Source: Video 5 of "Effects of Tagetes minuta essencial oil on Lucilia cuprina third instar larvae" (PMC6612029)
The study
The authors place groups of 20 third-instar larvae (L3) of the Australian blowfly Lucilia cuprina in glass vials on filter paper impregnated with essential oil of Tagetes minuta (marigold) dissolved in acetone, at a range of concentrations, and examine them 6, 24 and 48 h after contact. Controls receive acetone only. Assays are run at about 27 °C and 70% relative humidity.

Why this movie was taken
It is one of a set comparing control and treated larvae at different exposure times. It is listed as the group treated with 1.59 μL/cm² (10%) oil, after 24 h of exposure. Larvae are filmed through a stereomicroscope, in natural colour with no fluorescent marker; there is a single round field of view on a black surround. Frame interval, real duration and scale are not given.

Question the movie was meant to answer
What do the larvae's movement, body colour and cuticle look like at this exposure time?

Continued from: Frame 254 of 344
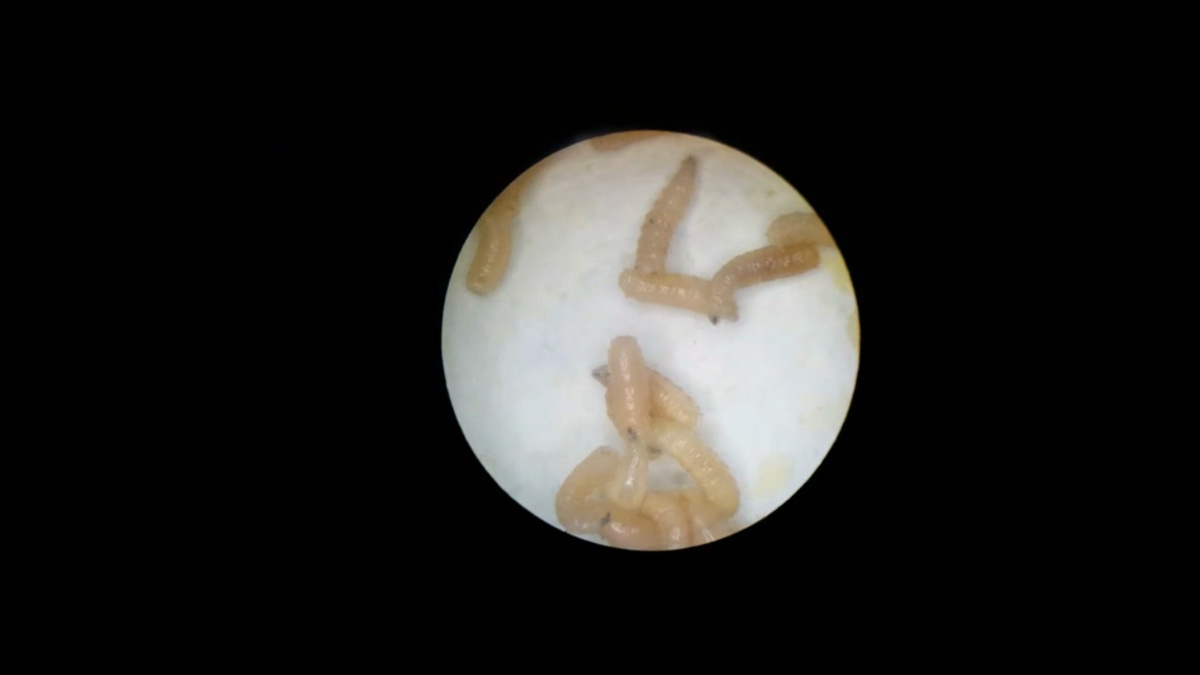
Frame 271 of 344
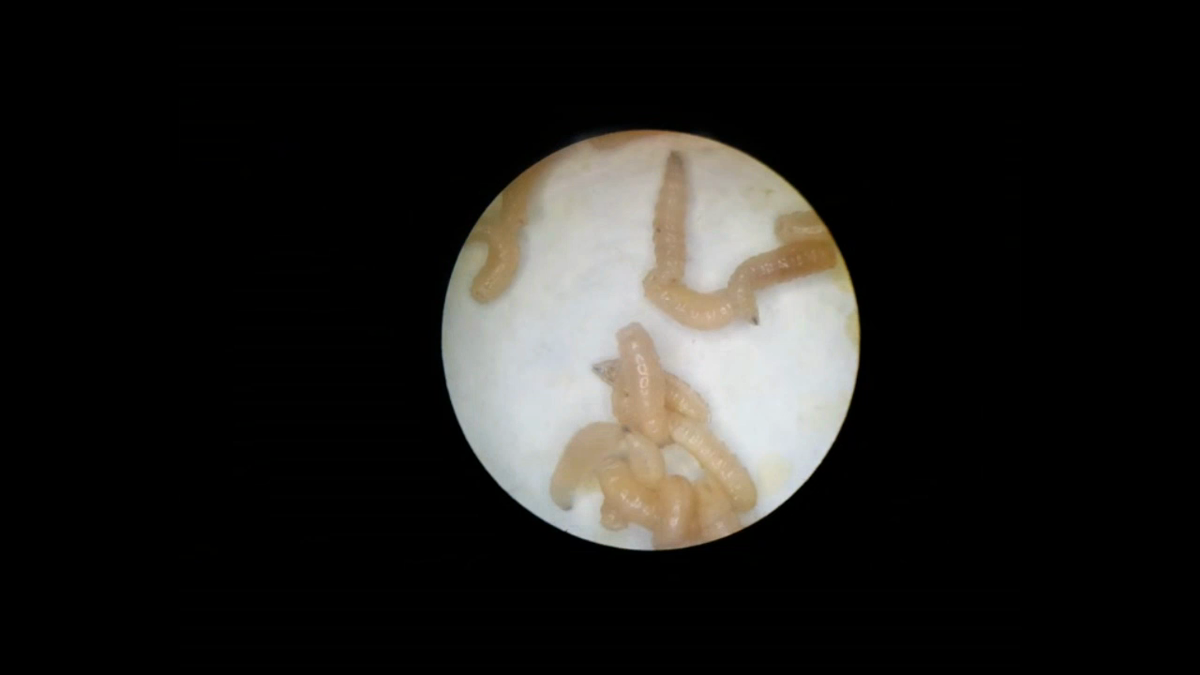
The larvae keep coupling mouth contact with body bending. In the lower heap, the curled larva unrolls its hook-bearing front, reaches past the field edge, then swings a dark-tipped end back into view. The blur at the end suggests a quick late sweep, probably from longitudinal muscles on one side relaxing as the other side shortens. The clear-necked larva keeps its hooks near the pinker larva throughout while its neck shortens and thickens, as expected if it pulls against an anchored mouth. The pinker larva pokes its own hooks into the gap, then tucks them away as its rear swings out and back.

In the upper cluster, the darker larva holds its neck bent over the pale neighbour, with its downward-pointing front and hooks projecting beyond. The neighbour bows into a curve and draws its own clear front out of sight beneath the crossing. The darker larva probably holds this bend with its own muscles, though the bowing body under it could help push it. It shifts toward the field edge with its neighbours, without further darkening or puparial contraction.

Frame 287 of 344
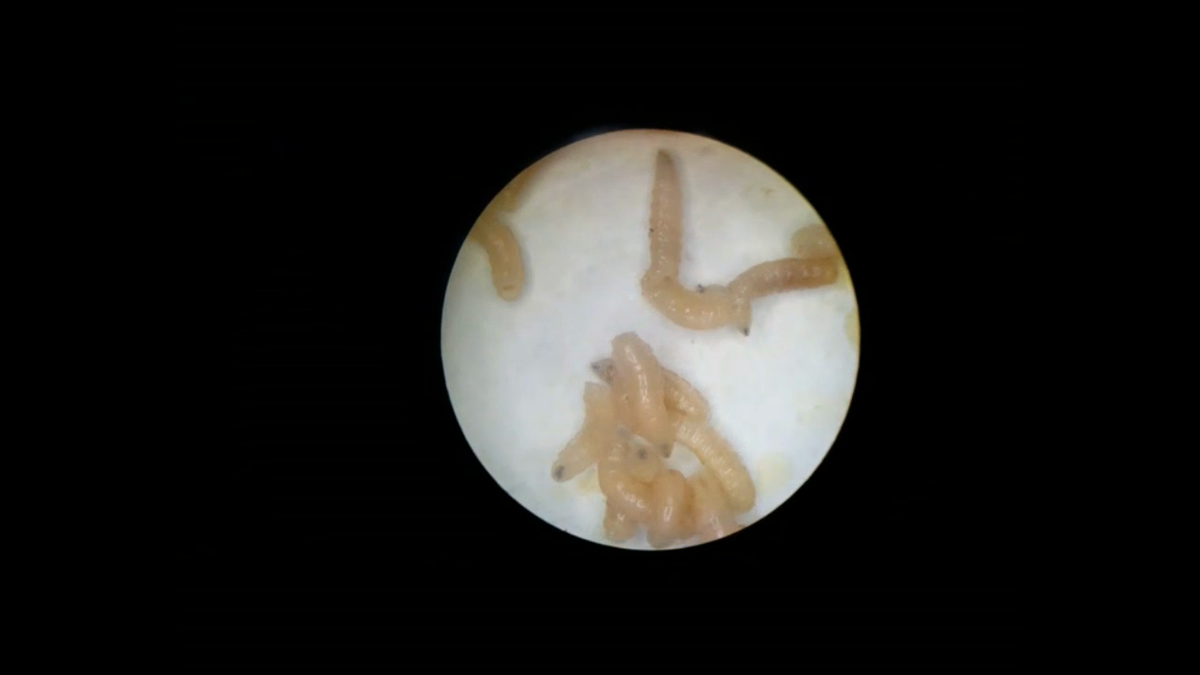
The larvae release, stretch and pull back their fronts, so motor control still switches between reaching and retraction. The curled larva completes its sweep early and straightens as a long taper. Its paired amber spots, probably posterior spiracles, now lie opposite its dark hooks, separating normal hardened cuticle at both ends from damage. It then shortens and thickens more gradually, turning its hooks nearly end-on, as longitudinal muscle contraction would do in a fixed-volume body. The clear-necked larva quickly leaves the pinker larva and folds its hooks against its own body, so any mouth grip was reversible. The pinker larva's hooks reappear late.

In the upper cluster, a second hook pair emerges between the darker larva and its pale neighbour. It is probably the neighbour's front, which slipped beneath the crossing earlier and now comes out on the other side. The downward-pointing front still tapers from the darker larva's bent neck and hardly moves. No larva visibly darkens further.

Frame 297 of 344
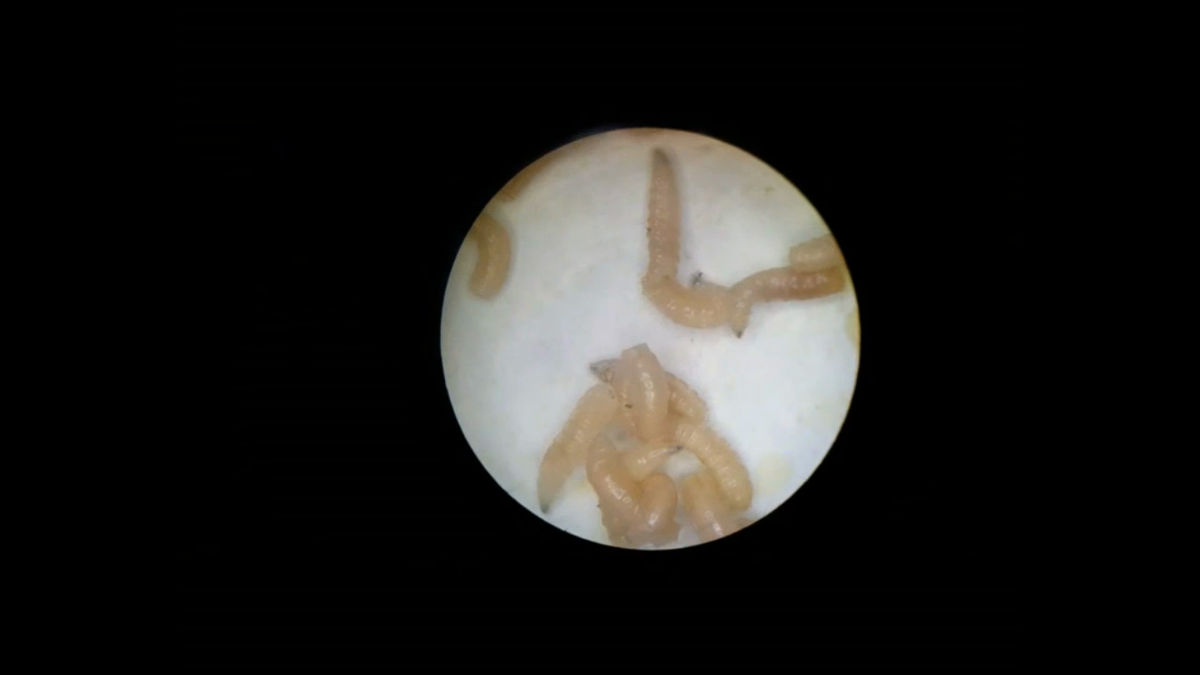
The larvae switch quickly between retraction and extension, so their hydraulic drive is still intact. The larva that had shortened with its hooks end-on elongates into a taper, probably as transverse muscles squeeze haemolymph forward. It then keeps its tip almost fixed while its body curves. That pause could be mouth-hook anchoring, but its rear has not yet advanced, so this is a reach rather than a completed stride.

Within the heap, the pinker larva's hooks meet another hook-bearing front. The pinker tip then disappears, leaving a blunt end, either retracted or tucked underneath. The other front gradually narrows to a point and extends past it to the larva alongside. Touch may steer these movements, but the contact alone does not show this.

At the upper-left edge, a blunt end, probably a rear, swings outward as its body bends. In the upper cluster, the pale neighbour's hooks lift late, while the darker larva's downward-pointing front barely shifts, so activity remains uneven. Body colour is unchanged.

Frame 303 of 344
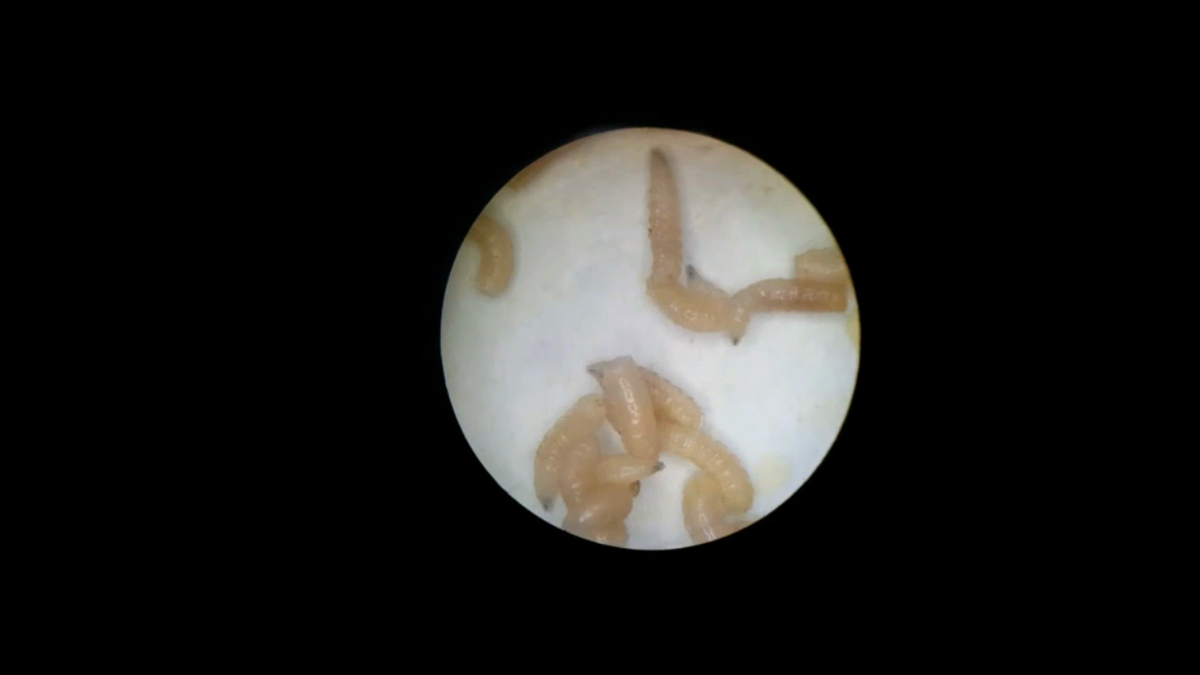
The larvae in the heap shift from reaching to withdrawing and bending, with antagonistic muscles still working in turn. The slender front that had reached the larva alongside draws back from it and thickens, turning its dark hooks outward at a blunter tip. Longitudinal and mouth-hook retractor muscles probably pull it in. The larva across the top of the heap tilts and lengthens toward this tip, while a dark speck on its flank slides out of sight, so it has probably rolled as well.

The looped larva below shifts steadily sideways onto the tapered larva, uncovering an amber-dark body late. This body emerges from under the edge of the sliding larva, outside its outline, so it is more likely a loose grain on the paper than a spiracular plate or new melanisation. The tapered larva bows with its hooks nearly in place, and its opposite end draws in slightly. Anchoring remains plausible, but the neighbour's push could also bend it.

In the upper cluster, the pale neighbour's clear front extends gradually behind its hooks, while the downward-pointing front and darker larva shift only slightly. Body colour is unchanged.

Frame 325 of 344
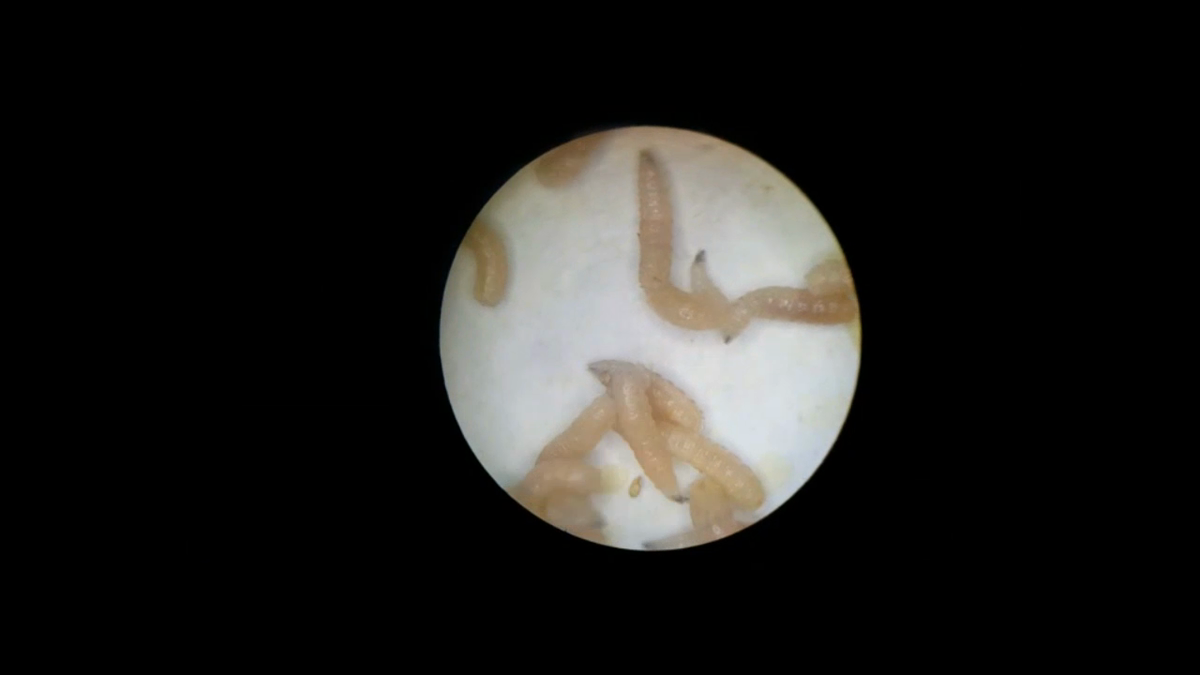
The larvae again alternate hydraulic extension with rapid withdrawal. The larva across the top of the heap first holds a blunt lower end, then narrows and lengthens until its hooks emerge, as if transverse muscles were driving haemolymph forward. They pass the clear front lying against it, and that front then pulls out of the gap abruptly, with blur suggesting a quick retreat. Touch may have triggered a withdrawal reflex, though the retreat could be spontaneous. The tapered larva loses sight of its hooks beneath the looped body, and its visible part gradually straightens.

The amber grain stays behind on the paper once the front leaves, confirming that it is loose material. The yellow stain beside it, already glimpsed under the heap early in the movie, is uncovered again, so it is not newly released fluid; its origin is unknown.

In the upper cluster, the clear front shortens, then stretches out again, while the downward-pointing front barely moves. Other larvae push in at the edges. No larva visibly darkens or contracts into a puparium.

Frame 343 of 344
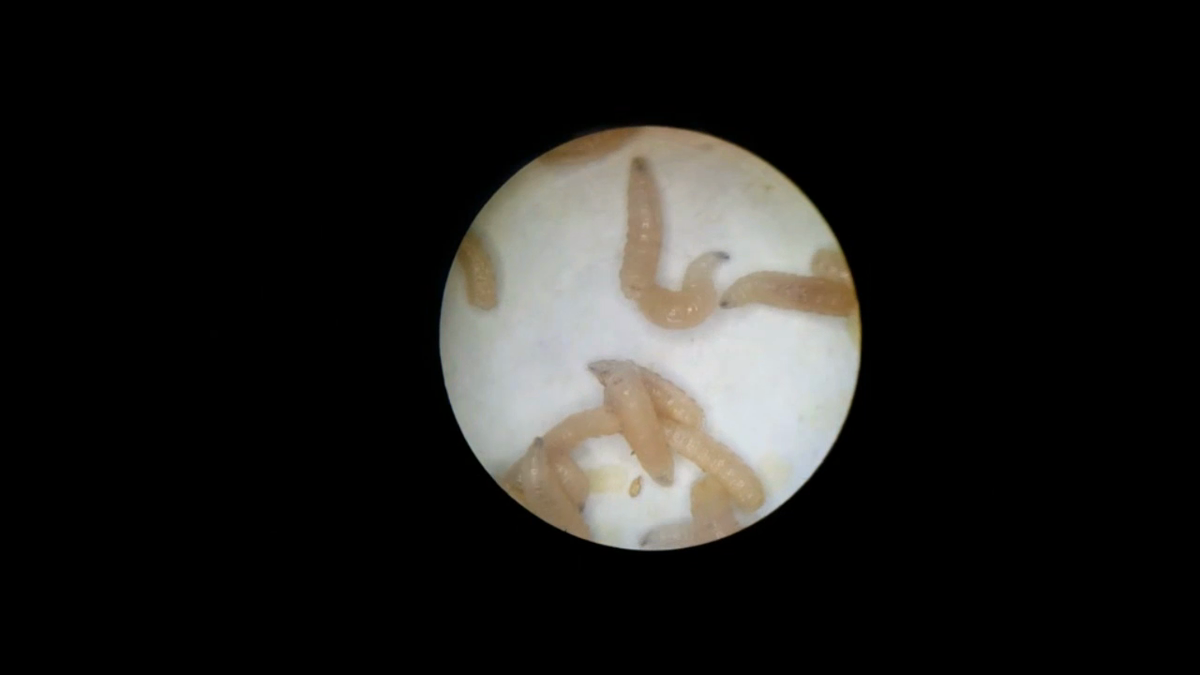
The darker larva shows clear active movement: its narrow neck holds its hooks near the pale neighbour, then shortens and thickens as it pulls away late, probably through longitudinal and mouth-hook retractor muscles. The separation confirms that the downward-pointing front is the darker larva's. The upward clear front belongs to the pale larva, which curls into a U and swings its hooks outward. The upright body above it is probably a separate larva, since a blunt rear now shows where the two meet.

In the heap, the larva lying across the top bends its front sideways, then draws it in to a blunter tip, while a clear front beside it sweeps steadily upward, like a head cast. A narrow, dark-tipped front at the top of the heap hardly shifts, so activity is uneven.

At this point neuromuscular control works, bodies are plump, and no spread of darkening or puparium formation is visible. A subtler oil effect, such as slowed or uneven activity, needs the controls to judge.

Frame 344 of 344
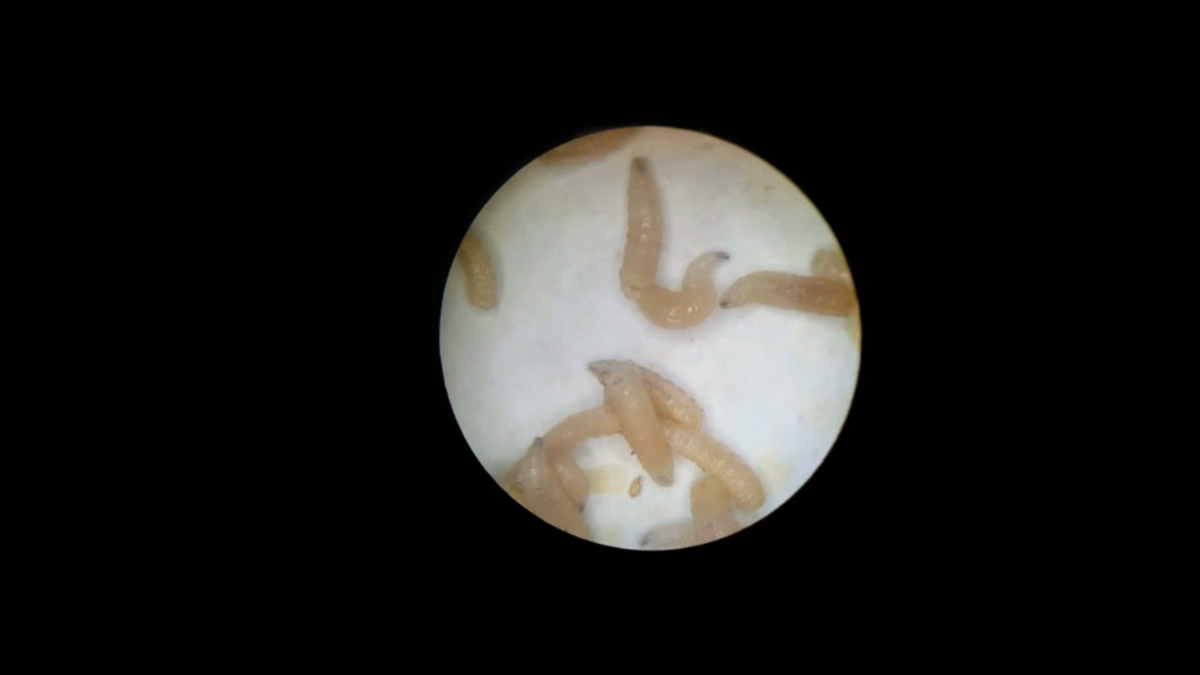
The larvae do not visibly move or change colour over this last single-frame step: the pale larva keeps its U-shaped bend, the darker larva's hooks stay beside it, and the fronts in the heap hold their positions. This frame nearly repeats the one before it, as many frames between 63 and 203 do, so the stillness reflects the recording and says nothing about paralysis or fatigue. The bodies remain plump, so haemolymph pressure is probably maintained, and the dark pigment is still mainly at the hook-bearing tips, without new patches on the body wall.

The overall reading stands: these larvae are alive and coordinated, with no clear cuticle damage, but any partial effect of the oil can be judged only against controls.

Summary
Blowfly larvae move by squeezing haemolymph against a soft cuticle. Transverse muscles probably drive extension and longitudinal muscles shortening, the antagonists known in fruit fly larvae (PMC6572865), while mouth hooks can anchor the front. In this movie that system works throughout. By frame 44 the larvae bend, reach and withdraw; by frame 124 fronts sweep sideways like head casts. By frame 164 one larva completes a crawling stride, and by frame 181 its head has left the field. Most others stay bunched, and from frames 181 to 287 several hold their hooks against neighbours while their bodies bend, then release. Frames 287–325 show repeated switching between reaching and retraction. The darker larva mostly tilts and swings about a nearly fixed hook tip at first, while the lively clear front beside it belongs to its pale neighbour. It bends its own neck by frame 254, and by frame 343 it shortens its neck and pulls away. Bodies stay plump, and no larva visibly darkens further or forms a puparium. Between frames 63 and 203 the file mixes near-repeated frames with larger steps, so sudden jumps there are not twitches and real speeds are unknown.

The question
Partly. Movement is clear: the larvae are alive and coordinated, with reaching, retraction and turning (frames 44–343) and at least one crawling stride (frame 164), but activity is uneven: few travel, and one dark-tipped front at the top of the heap hardly shifts from frame 271 to 343. Most bodies are pale cream to pinkish, with dark pigment mainly at the mouth hooks; one larva is browner toward its rear from the start, without darkening further (frames 1, 125, 237, 344). The cuticle looks flexible and intact, without spreading dark patches, collapse or puparial contraction, though fine damage would not be resolved. The movie cannot show whether the oil slowed or darkened the larvae, because it has no control, time scale or label confirming treatment. Other movies of the set also show bunched, reaching larvae, so bunching alone is weak evidence of an oil effect, but their treatments could not be matched here.

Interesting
1. Hooks stay against neighbours while bodies bend (frames 181–271), then release (frame 287), and earlier several hooks gather round an amber grain (frame 44). This could be mouth gripping that holds the heap together, feeding attempts, aggressive biting or simple contact. Contact is clear, gripping moderately likely. Close-up filming of hooks, wound checks and comparison with acetone controls would test it.

2. One larva is darkest at its rear, yet retracts actively at frame 343. Gut contents, early tanning or melanisation after damage could explain this. The colour difference is clear, the cause unknown. Following marked larvae to pupariation, dissecting the gut and assaying phenoloxidase would separate these.

3. Yellow stains mark the paper, one visible from frame 1 and another under the heap, glimpsed by about frame 20 and uncovered again by frame 325. They might be excreta, regurgitated fluid or oil residue; if larval, the oil could be increasing fluid loss, but neither stain was seen being made. Confidence is low. Comparing oil paper without larvae with control vials, analysing the stains chemically and weighing larvae would test this.

